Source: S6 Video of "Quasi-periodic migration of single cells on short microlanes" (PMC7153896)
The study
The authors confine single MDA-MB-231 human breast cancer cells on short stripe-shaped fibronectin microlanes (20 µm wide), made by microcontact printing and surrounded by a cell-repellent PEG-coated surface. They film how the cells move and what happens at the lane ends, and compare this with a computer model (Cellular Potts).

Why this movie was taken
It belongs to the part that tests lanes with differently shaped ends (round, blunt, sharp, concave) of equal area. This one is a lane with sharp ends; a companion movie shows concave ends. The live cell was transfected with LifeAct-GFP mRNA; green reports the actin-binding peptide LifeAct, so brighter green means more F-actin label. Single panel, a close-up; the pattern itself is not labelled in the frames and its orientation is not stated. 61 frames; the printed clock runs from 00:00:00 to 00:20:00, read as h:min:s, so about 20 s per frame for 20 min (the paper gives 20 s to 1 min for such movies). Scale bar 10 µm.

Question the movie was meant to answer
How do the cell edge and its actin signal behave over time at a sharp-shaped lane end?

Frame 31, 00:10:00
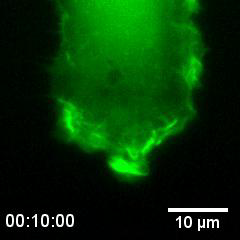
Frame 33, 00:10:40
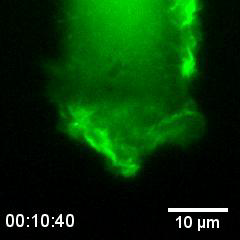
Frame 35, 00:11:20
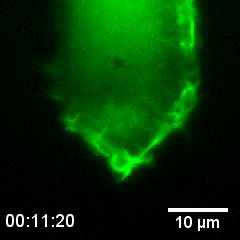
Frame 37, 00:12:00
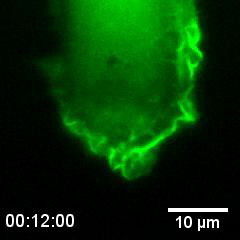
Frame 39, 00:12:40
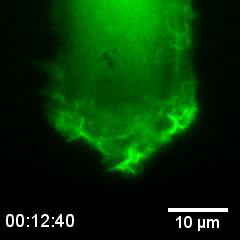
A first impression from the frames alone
Tip reach is only partly tied to the amount of tip F-actin. Between about 00:09:00 and 00:10:40 the tip changes from a dense clump to a small weak patch, yet the leading limit stays within about 1.5 µm. After 00:18:20 the tip is almost emptied and steps back about 1 µm, then holds to the end. Dense actin does not advance the tip and losing it does not collapse it. Adhesion probably holds most of the reach, with dense actin supplying a small extra part. That would mean actin brightness is a poor proxy for edge position at a sharp end.

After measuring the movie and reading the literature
Cell tip reach only loosely tracks actin brightness
In one cancer cell filmed for 20 minutes at a pointed adhesive lane end, the tip edge moved back in only 3 of 7 episodes when its actin label faded strongly, and losing most of the label was accompanied by a retreat of about 1 µm, although the movie ends too soon to know whether the tip would later have withdrawn.

What the film cannot show comes first: no adhesion marker, no pattern outline, no inhibitor and one cell. Anything about adhesion holding the tip is inference.

What is seen is that the reach of this one tip and the brightness of its actin label are loosely tied. Among seven episodes in which actin behind the tip fell by at least a quarter within 80 s, the edge moved back in three, stayed nearly still in three and went forward in one. Among four brightenings, only one brought a clear advance. In the reader's first window, frames 28-33, the bright area shrinks from 17 to 6 µm² and the edge slips back about 1 µm, but one frame later, with still less bright actin, it re-advances about 1 µm. After frame 53 the label drops to a fifth and the edge steps back about 1 µm, then holds. Fixed thresholds exaggerate retreat when a tip dims (0.4-0.6 µm in a dimming control); a brightness-normalised edge keeps the result, as does measuring from the shoulders. In one frame, label explains 3-6% of tip position before frame 55, and 27-31% with the final fading included.

The likeliest reason is that the pattern's end limits the reach. The tip's local furthest positions are faint veils, 10 of 10 (partly geometric). Veils that fail to adhere might recoil into the bright clump. A lagged correlation agrees (actin follows reach by 20-40 s, p 0.006-0.019; 51 of 60 overlapping analysis choices), but counting events does not: actin is higher after a peak than before it in 6 of 10, against a base rate of 0.52, each half alone is weak, and the concave-end movie shows no such lag. I hold recoil at 0.35.

The reader's interpretation is partly supported. Label brightness is a poor proxy for reach here. 'Dense actin supplies a small extra part' is possible: in the final fading actin falls first and the edge follows. 'Losing it does not collapse it' rests on 80 s; Fig 7c shows a dim front withdrawn from a sharp end.

The paper states that PEG impedes adhesions and that protrusions onto it retract, without plotting tip position against actin in Figs 5-7 or the files read. The nearest paper, PMC3237434, shows protrusions at adhesive corners folding back; PMC5923236 shows protrusion without rising actin. What is left is a small measurement at one sharp end. Faster imaging of many cells with membrane, paxillin and fibronectin labels would decide; density rising before reach would refute recoil.

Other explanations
(1) Dense actin adds a small part of the reach (reader). For: all-frame r 0.52-0.55; actin falls from f54 and the edge steps at f57; 3 of 7 fadings retreat. Against: R2 0.03-0.06 before f55; 4 of 7 fadings without retreat; 1 of 4 brightenings with clear advance. 0.3. (2) The last minute is the start of ordinary depolarisation and withdrawal, cut short. For: Fig 7c last panel, dim front withdrawn from the sharp end; hold seen for 80 s only. Against: edge still for 5 frames. 0.6 for f54-61; undercuts 'losing it does not collapse it'. (3) Load feedback: branched actin densifies where spreading is blocked (PMC13015326). For: same lag sign. Against: same weak counts; no tension measure. 0.25. (4) Tension or cortex stiffness, not adhesion, holds the edge. Untested. 0.2. (5) Ruffle height or focus changes brightness. For: widefield-like haze, one plane. Against: shoulder filaments sharp while the tip fades. 0.15. (6) Threshold bias: real for fixed thresholds (0.4-0.63 µm), removed by normalising. 0.05. (7) Stage drift: excluded for the last step (0.97 µm relative to the shoulders). 0.02. Rivals are not mutually exclusive.

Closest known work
Nearest: PMC3237434 (opened, passages): fibroblasts on square fibronectin islands have focal adhesions in corners, protrude there, and the protrusions fold back over the cell, 'likely because the surrounding substrate was non-adhesive'. Same: pinned adhesive points, protrusions beyond them that fail. Differs: fibroblasts, PDGF, no time series of reach against actin. PMC7153896 (source, read in large part): same movie, adhesion-limited transient protrusions, not measured. PMC5923236 (opened, passages): PtK1 edge segments; accelerating protrusion proceeds while actin intensity is on a plateau, other classes rise together; so brightness is a known imperfect readout of edge motion; velocity, unconfined. PMC13015326 (opened, passages): branched actin enriches at maximal spread area. PMC2535565 (opened, passages): adhesions define the lamellipodium/lamellum boundary. Left as new: only a frame-by-frame count and correlation of tip position against LifeAct at one sharp adhesive end.

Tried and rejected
Edge-relative bands as an actin measure for correlation: rho -0.72 for same-frame differences is partly geometric. Fixed box including the edge: inflated positive coupling. Half-of-peak edge in the first script followed the interior. First S5 script hit the scale bar, replaced. Recoil as the firm explanation: weakened after the event count (6 of 10, base 0.52). Note that the normalised edge lies slightly further out when the tip is dim, so the dim-veil count was also checked with the fixed threshold (10 of 11). Ten literature searches of titles and abstracts found no tip-position/LifeAct series on pointed patterns; limited coverage.

